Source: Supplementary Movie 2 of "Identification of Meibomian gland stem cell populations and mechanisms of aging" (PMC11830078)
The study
The authors use single-nucleus RNA sequencing, lineage tracing, live imaging and mouse genetics to look for the cells that maintain the Meibomian gland, a lipid-secreting eyelid gland whose acini connect to a central duct through short ductules.

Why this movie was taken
To follow Lrig1-lineage cells directly in living tissue. A tarsal plate explant from a male Lrig1-CreERT2 Rosa26-nTnG mouse (tamoxifen at P40-P42, imaged at P102 according to the legend; the main text says 40 days of tracing) was cultured ex vivo. Green is nuclear GFP in cells that had Lrig1-driven Cre activity and in their descendants; the grey nuclei are presumably unrecombined cells carrying the reporter's nuclear tdTomato (not stated). Single panel; confocal z stacks (3 µm steps, 10x objective), maximum projected, taken every 15 min; the printed clock runs from 0.0 to 916.4 min. No scale bar is visible. White dotted lines border the labelled central duct; red dashed lines appear to outline acini, one of which is labelled. Coloured arrowheads mark cells the authors followed.

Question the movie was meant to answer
How do GFP+ cells in the ductule behave over about 15 h of culture?

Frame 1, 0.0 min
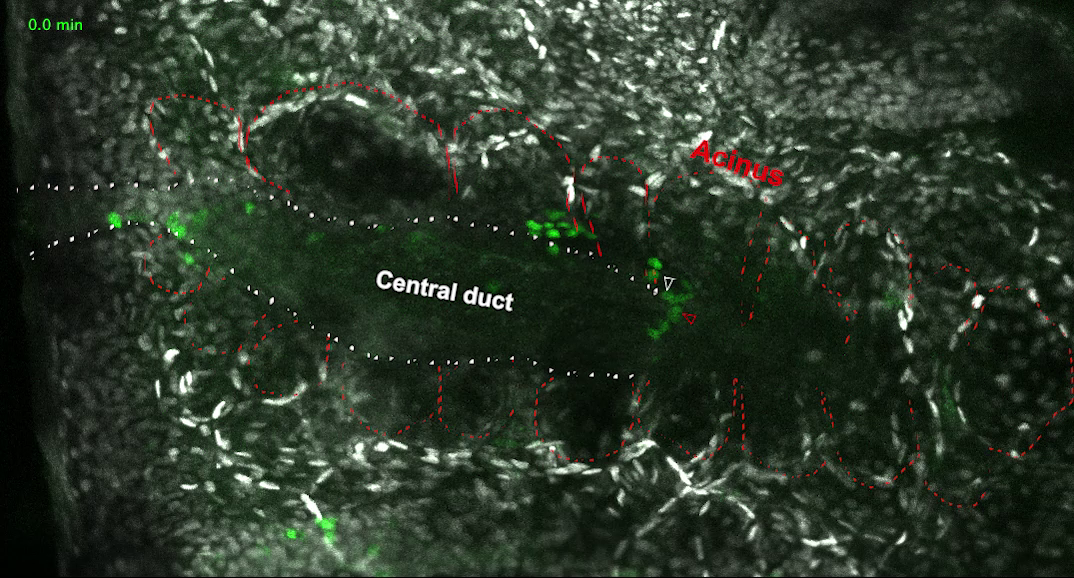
The Meibomian gland is a holocrine gland: its product is made of whole cells, so it must keep replacing them. From other work, basal cells at the rim of each acinus divide, and their daughters move inward, fill with lipid and disintegrate. The resulting meibum drains through short ductules into the central duct and out at the lid margin [PMC12732064]. Here the acini flank the duct. Their interiors look dim and short of nuclei, but acini in a K14:H2B-GFP explant from the same study show nuclei throughout, so weak reporter signal or poor light penetration probably explains more of this than large lipid-laden meibocytes do. The elongated nuclei packed around them are probably largely stromal.

Cre activity in Lrig1-expressing cells permanently switched on nuclear GFP weeks ago, so GFP reports ancestry, not current Lrig1 expression. Labelled nuclei are sparse and grouped: a tight cluster lies at the duct border beside an acinus base, a looser chain sits where the outlined duct ends near the labelled acinus, and a few lie near the duct's narrow end, probably toward the orifice. This grouping suggests local clones, but one frame cannot show shared descent. The diffuse signal in the duct lumen may be autofluorescent secretion.

The arrowheads pick out cells in the chain, apparently at the ductule. The movie will test whether such cells stay put, divide, or migrate toward acinus or duct.

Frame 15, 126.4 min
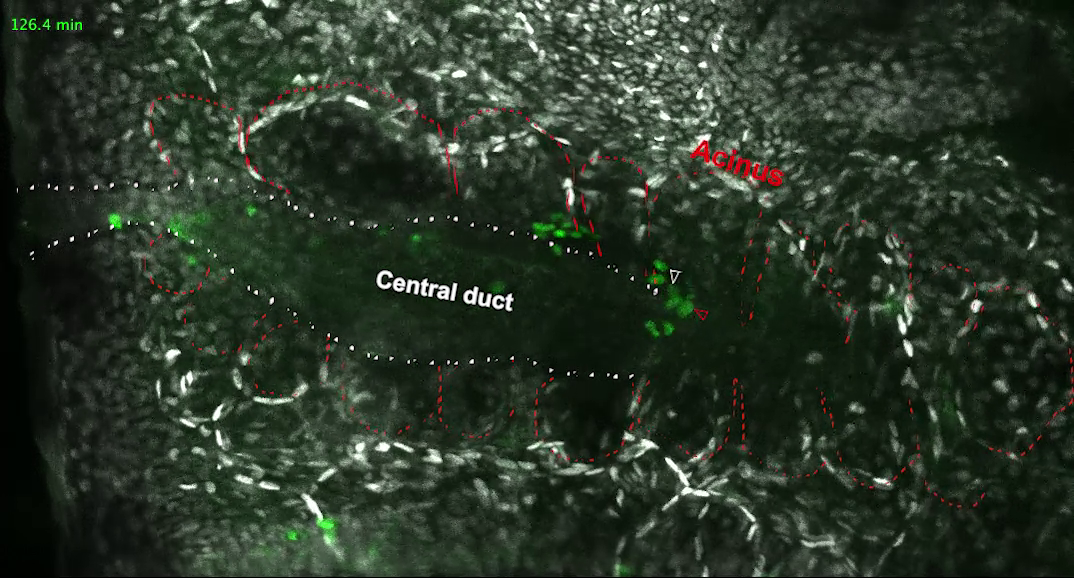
The Lrig1-lineage cells at the ductule begin to rearrange while the gland around them largely holds its form. Their chain loosens: the nuclei near the arrowheads shift by roughly one nuclear width away from the duct's outlined end, mostly in the last 45 min, while the lowest nuclei stay near the duct, leaving a gap between the groups. Surrounding presumed stromal nuclei barely move, so the whole explant is not simply drifting. Still, the cluster at the duct border also slides slightly the same way while staying compact, so a small shift of the epithelium could account for part of the motion.

The uneven displacement probably reflects ductule cells moving past their neighbours, as expected in an epithelium that supplies cells to an acinus or duct, but two hours is too short to establish a destination. Separate nuclei are now easier to distinguish in the chain; because a small focus change could do this, it is not evidence of division.

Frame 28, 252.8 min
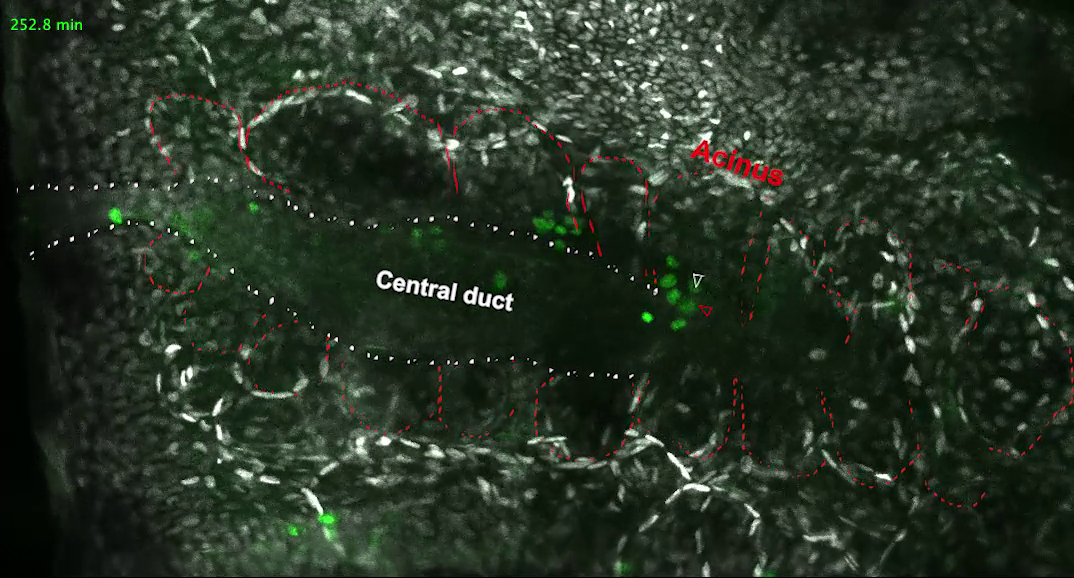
The ductule's Lrig1-lineage cells now part ways, so their movement is no longer well explained by the whole epithelium sliding: the cluster at the duct border holds its place. The two lowest nuclei, side by side at the start, separate steadily. One moves toward the duct lumen and becomes small, round and bright, while its partner moves slightly the other way. Such compaction could reflect nuclear condensation in a terminally differentiating or dying cell, but a change in depth or nuclear orientation remains possible.

The nucleus at the red arrowhead behaves differently. It is larger than most of its neighbours through about 220 min, then its GFP peak falls by roughly 40% while the nucleus stays broad and hardly moves. Neighbouring nuclei do not fade with it, so bleaching is unlikely. A cell entering mitosis would do this, as the nuclear envelope opens and GFP spreads into the cytoplasm; early differentiation or sinking out of focus could look similar. The white-marked nucleus stays faint as it advances.

The uppermost nuclei also advance away from the duct's outlined end. Opposite movements would fit a ductule supplying both acinus and duct, though neither fate is shown, and no daughter nuclei are yet evident.

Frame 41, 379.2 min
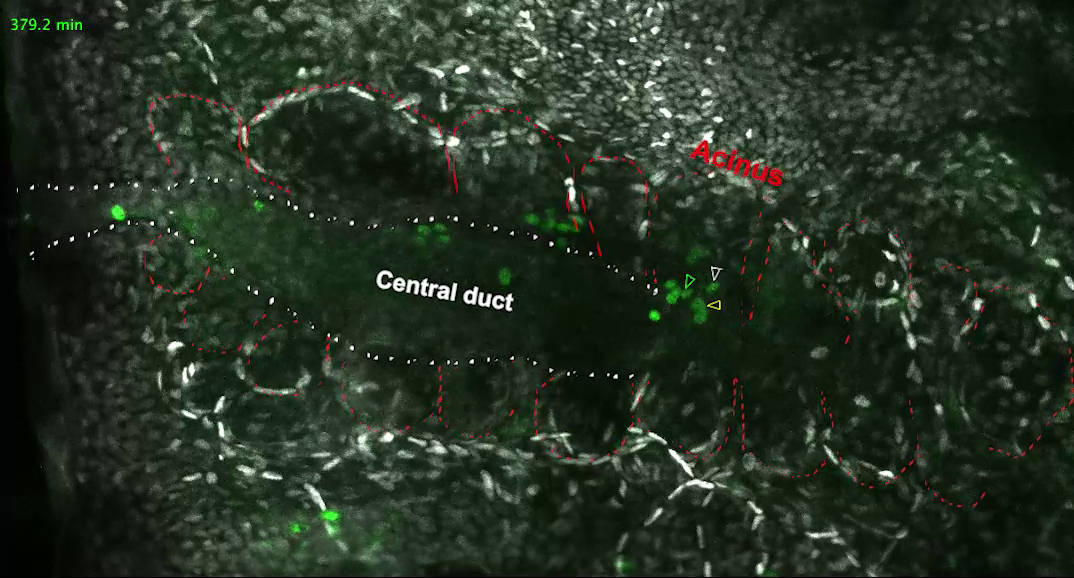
A Lrig1-lineage cell in the ductule has probably divided, so this population makes new cells as well as moving them. Around 284 min the large, diffuse nucleus at the red arrowhead gives way to two smaller ones, one on each side of its former position, which the authors mark with green and yellow arrowheads. This fits GFP dispersing as the nuclear envelope breaks down and returning to the daughter nuclei. No mitotic figure is resolved, and a neighbour emerging from overlap remains possible.

A second cell, beside the duct's outlined end and not marked, may divide almost at the same time. Its broad nucleus turns diffuse at 284 min, and by 300 to 316 min two smaller nuclei flank its place and sharpen. One joins the duct-side group; the other moves away to join the faint uppermost cell. Two overlapping nuclei separating could look the same.

After a quick initial separation, the marked presumed daughters stay less than two nuclear widths apart. The green-marked one remains nearer the duct; its sister drifts farther away with a neighbouring cell. Both still lie in the ductule region. The white-marked nucleus brightens at about 270 min and keeps advancing, while the uppermost cells dim as they move off. The compact bright nucleus persists without moving deeper into the lumen, giving no further sign of shedding.

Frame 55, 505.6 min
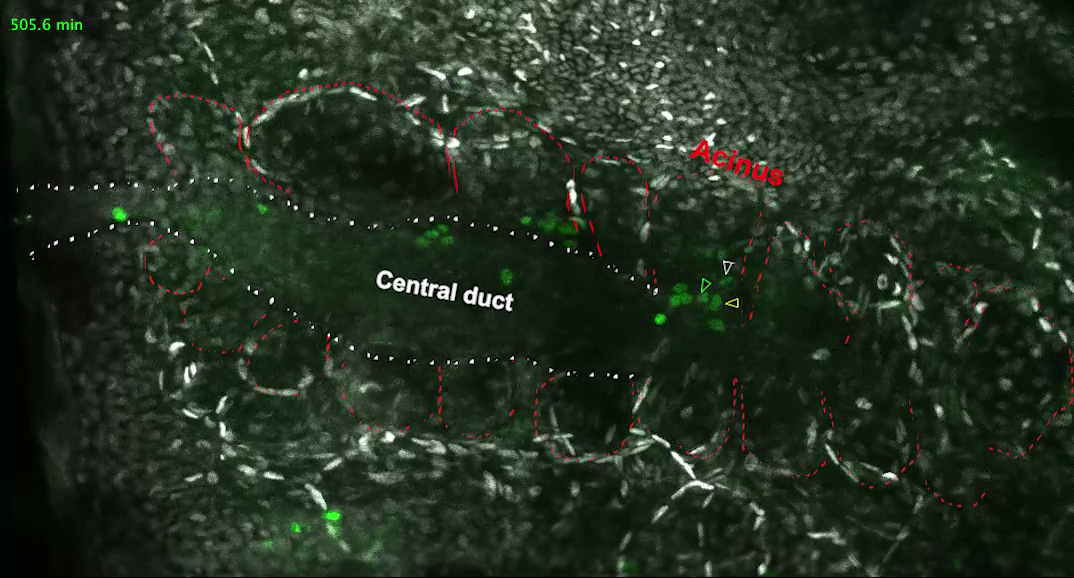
The presumed daughters now travel together, both moving about one and a half nuclear widths away from the duct's outlined end, so a split onto different paths is not supported. The green-marked cell pulls away from the duct-side group, which advances less, and closes on its yellow-marked sister. The sister parts from the neighbour it had been drifting with, a gap opening mainly between about 458 and 490 min. The white-marked cell advances about one nuclear width and dims again.

The faint uppermost nuclei keep pace or go farther. They cross the mouth of the labelled acinus and lie within its outline in projection, probably as two cells, while fading. They could be joining the acinus or passing above or below it, so their fate is unresolved.

Labelled nuclei elsewhere shift less, so tissue drift explains only part of this. The ductule cells are probably exchanging neighbours within a slow, shared flow away from the duct, perhaps driven by crawling on the basement membrane or by crowding. That direction could supply an acinus. No further division is evident.

The compact bright nucleus now shifts slightly with the group rather than into the lumen, which argues against active shedding.

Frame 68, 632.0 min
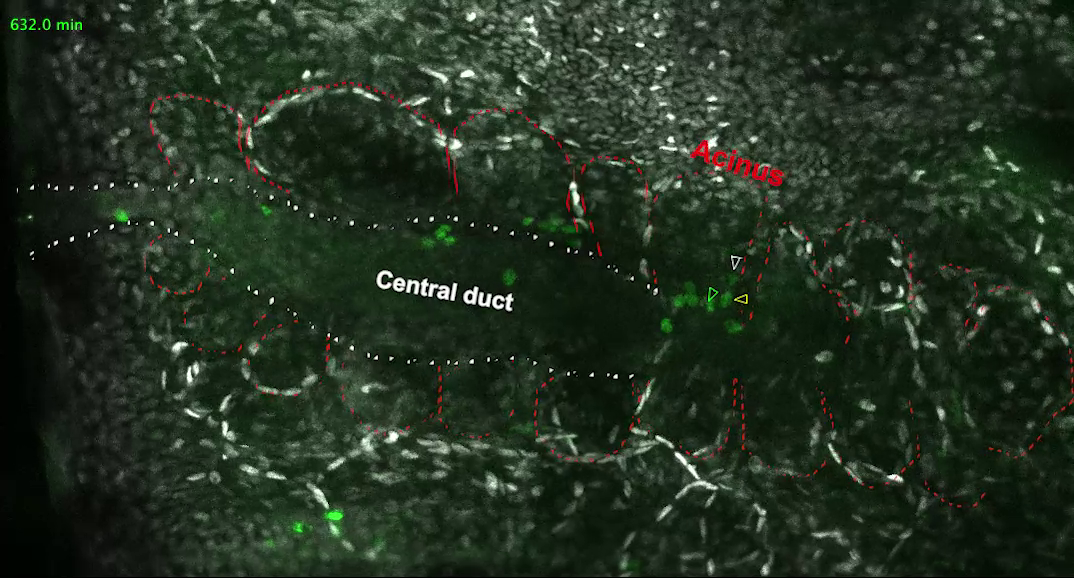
The Lrig1-lineage cells keep moving away from the duct's outlined end, and most of that motion is their own. Stroma and the labelled cells along the duct mostly shift together by only about a fifth to two-fifths of a nuclear width, so the explant as a whole is drifting slightly. The white-marked and both presumed daughter nuclei move more than half a nuclear width, and the compact nucleus about half.

The differences show cell rearrangement. The yellow-marked presumed daughter's former neighbour travels farthest of the brighter cells, about one and a half nuclear widths and twice the shift of the others, and reaches the boundary beside the next acinus. The white-marked cell and a faint uppermost nucleus approach the same side of the labelled acinus, close to its outline. This is the best evidence so far for movement toward acinar tissue, though a projection cannot show entry. The presumed sisters remain close, and the green-marked nucleus stands out more clearly from the duct-side group. No further division is evident.

The compact bright nucleus dims abruptly and spreads at about 616 min. Defocus or relaxation of the nucleus could explain this, but continuing condensation toward death looks less certain.

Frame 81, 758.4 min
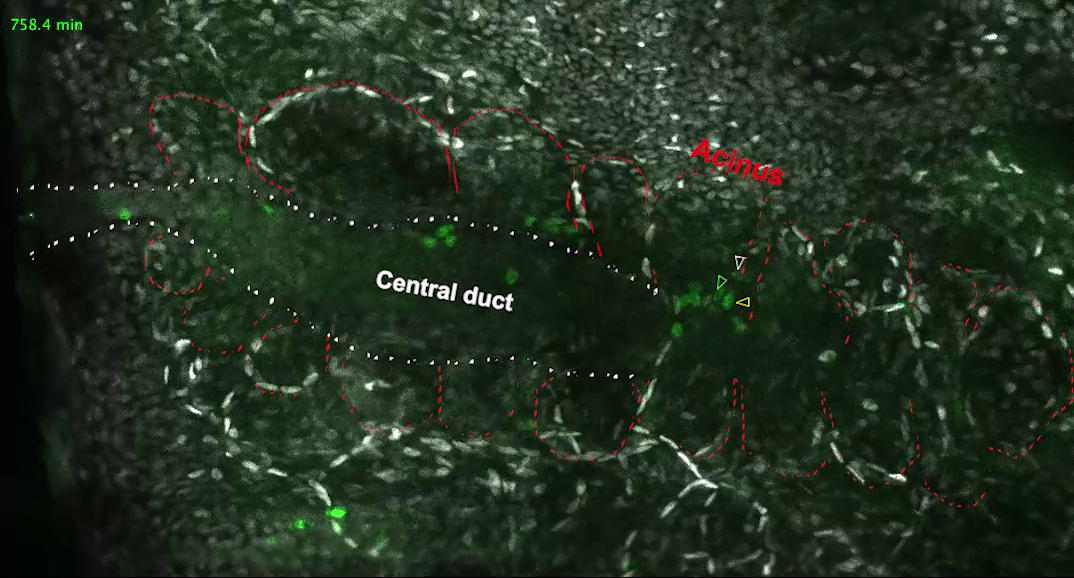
Two Lrig1-lineage cells now do most of the moving, in different directions, while the rest of the ductule group nearly keeps its place. The green-marked presumed daughter moves about one nuclear width toward the labelled acinus. The compact nucleus also moves about one nuclear width, away from the duct's outlined end and sideways from that acinus. The yellow-marked sister, its former neighbour and the duct-side group shift little beyond tissue drift, as do labelled cells along the duct border. Selective movement of this kind points to individual cells changing places rather than sliding of the gland.

The neighbour shows no clear entry into the adjacent acinus, perhaps because cells slow or crowd where the ductule meets acinar tissue. The white-marked cell, now very faint, lies just inside the labelled acinus's outlined edge, where basal cells would be expected, but its layer cannot be read from a projection. The sisters remain close, so separate fates are not established.

The compact nucleus stays distinct but remains broader and about 40% dimmer than before its sudden change. A lasting shift in depth or orientation, or nuclear relaxation, fits this better than a brief loss of focus. Hours of persistence without fragmentation make cell death less likely. No new division is evident.

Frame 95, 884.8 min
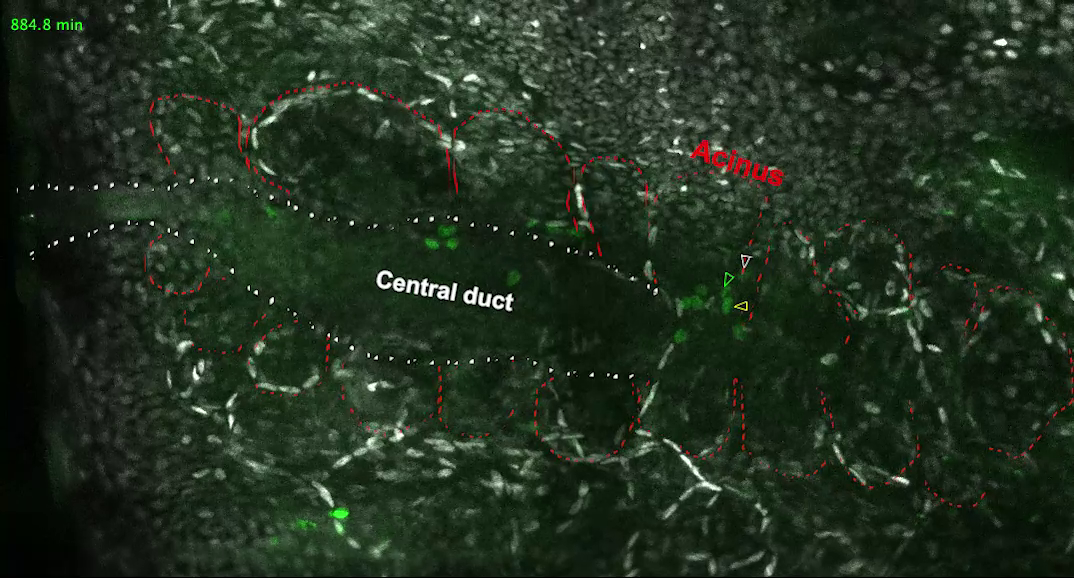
The labelled ductule now shows little net flow; the main change is in how the presumed sisters are arranged. The green-marked cell advances by roughly half to one nuclear width and comes to lie on the labelled acinus's side of its yellow-marked sister, while a gap opens behind it from the duct-side group. The sister, its former neighbour and the compact nucleus shift mostly sideways across the ductule axis. Nearby unlabelled nuclei share part of this shift, so tissue drift explains much of it, but not the green-marked cell's separate path. It is probably exchanging neighbours at the mouth of the acinus. The faint white-marked cell edges forward along the acinus's outlined rim.

About ten hours after the probable division, the sisters remain adjacent, and neither has clearly entered an acinus. No further division is evident.

Near the duct's narrow end, a bright labelled nucleus vanishes between two successive time points, about 774 and 790 min. Only faint diffuse signal is left, and no nucleus returns in the next 95 min. Loss this abrupt suggests that the cell lysed or was shed into the duct; division would be expected to leave two nuclei, and slow sinking out of focus would be gradual. A sudden displacement cannot be excluded.

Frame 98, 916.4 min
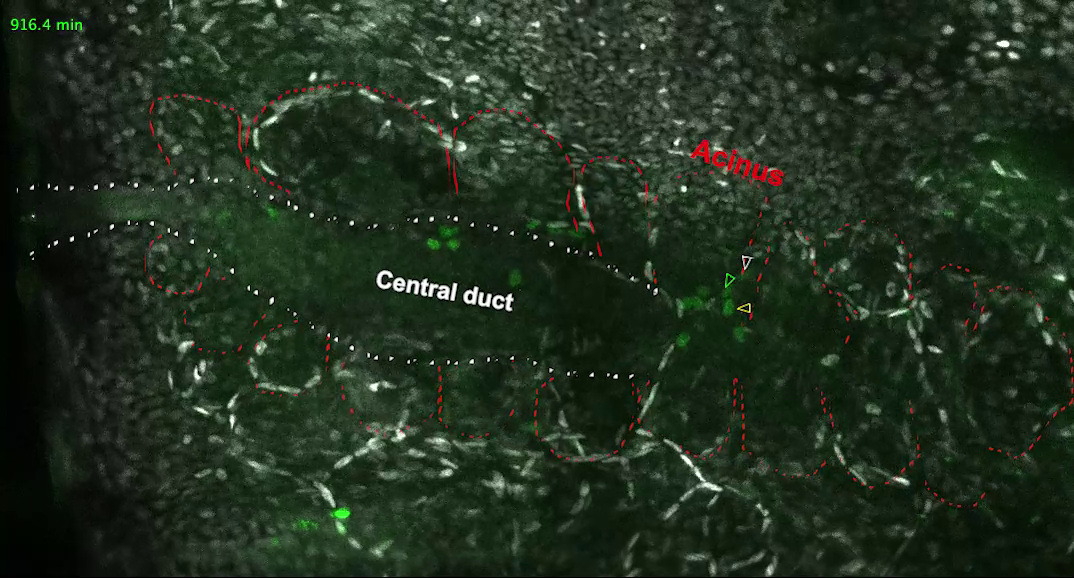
The ductule changes little in this last half hour. The green- and yellow-marked presumed sisters stay adjacent, with the green-marked cell on the labelled acinus's side, so the rearrangement persists. They shift only a fraction of a nuclear width, and the clusters along the duct border hold their places; the compact nucleus moves slightly more, about half a nuclear width. No new division appears. The compact nucleus remains intact, though broad and dim, giving no support to my early idea that this cell was dying or terminally differentiating.

Over about 15 h, Lrig1-lineage cells at the ductule move unevenly away from the duct's outlined end, and one probably divides, perhaps a second as well; the marked daughters keep close company. The explant drifts by about one nuclear width in the same time, so most of the cells' displacement is their own. The white-marked cell finishes against the outlined rim of the labelled acinus, which fits arrival in its basal layer. This supports a mobile and at least occasionally proliferative ductule population that could supply acini. It does not show stemness, and a projection cannot prove that any cell has entered the acinar epithelium; differentiation is unmarked, and culture may alter speed or behaviour.

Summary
The Meibomian gland secretes by destroying whole lipid-filled cells, so its acini need constant replacement. Nuclear GFP here marks descendants of cells that had Lrig1-driven Cre activity weeks earlier. At 0 min these cells form a loose chain where the outlined duct ends near the labelled acinus. By 252.8 min the chain has spread: most followed cells advance away from the duct, while one becomes compact and bright and moves slightly toward the lumen. Around 284 min the red-marked cell probably divides, and an unmarked cell beside it may divide at nearly the same time. The marked presumed daughters move away from the duct by 505.6 min and stay neighbours. Movement continues unevenly to 758.4 min: the green-marked daughter moves toward the labelled acinus, the compact nucleus moves back away from the lumen, and the white-marked cell reaches the acinus's outlined rim. By 884.8 min the green-marked daughter lies on the labelled acinus's side of its sister, and little changes by 916.4 min. Tissue drift accounts for about one nuclear width, but the presumed daughters end roughly four nuclear widths from the mother's starting position. Far from the ductule, a labelled nucleus near the duct's narrow end vanishes between 774 and 790 min, probably by lysis or shedding. Overall, the ductule cells rearrange and probably divide while the gland keeps its form.

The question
The movie answers partly. Ductule GFP+ cells are mobile: comparing 0.0, 252.8, 505.6 and 758.4 min, they shift away from the outlined duct and toward acinar tissue, at different rates. At least one probably divides, since one large nucleus at the red arrowhead (252.8 min) is replaced by two smaller ones, marked green and yellow, from about 284 min (both present at 505.6 min). A second, unmarked nucleus turns diffuse at 284 min and is replaced by two by about 316 min. No mitotic figure is resolved, so overlapping cells that separate remain possible in both cases. The white-marked cell ends at the inner edge of the labelled acinus's outline, where basal cells would be expected; this fits, but does not prove, acinar entry, because depth is lost in the projection. The sisters at 916.4 min lie at the acinus's mouth. Differentiation, self-renewal and duct contribution are untested, and this is one explant in culture.

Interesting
1. The presumed sisters remain adjacent for about ten hours while changing their relative positions. Retained adhesion or shared guidance could keep clones together as they leave the ductule. Confidence is moderate, because their kinship is inferred; the daughters of the possible second division seem instead to separate. Multicolour lineage tracing with faster imaging and a membrane marker would test it.

2. A labelled group along the mid-duct is barely detectable at 0 min, faint at 252.8 min and clear from 505.6 min, while the nearby cluster beside the acinus base fades. Duct cells could be moving into view, but tilt or depth drift seems likelier; confidence in a biological cause is low. Tracking through the unprojected z stacks would distinguish these.

3. The compact, bright nucleus first moves toward the lumen, then reverses. Its total GFP roughly doubles between about 126 and 300 min and later falls; at about 616 min it abruptly broadens and dims, and it never regains its compact form, yet it does not fragment. It may pass through a distinct nuclear state, or simply change depth and orientation. Confidence in its survival is moderate, in a distinct state low. Staining the fixed explant for cleaved caspase-3, keratins and PPARγ would test death, ductal and meibocyte identity.

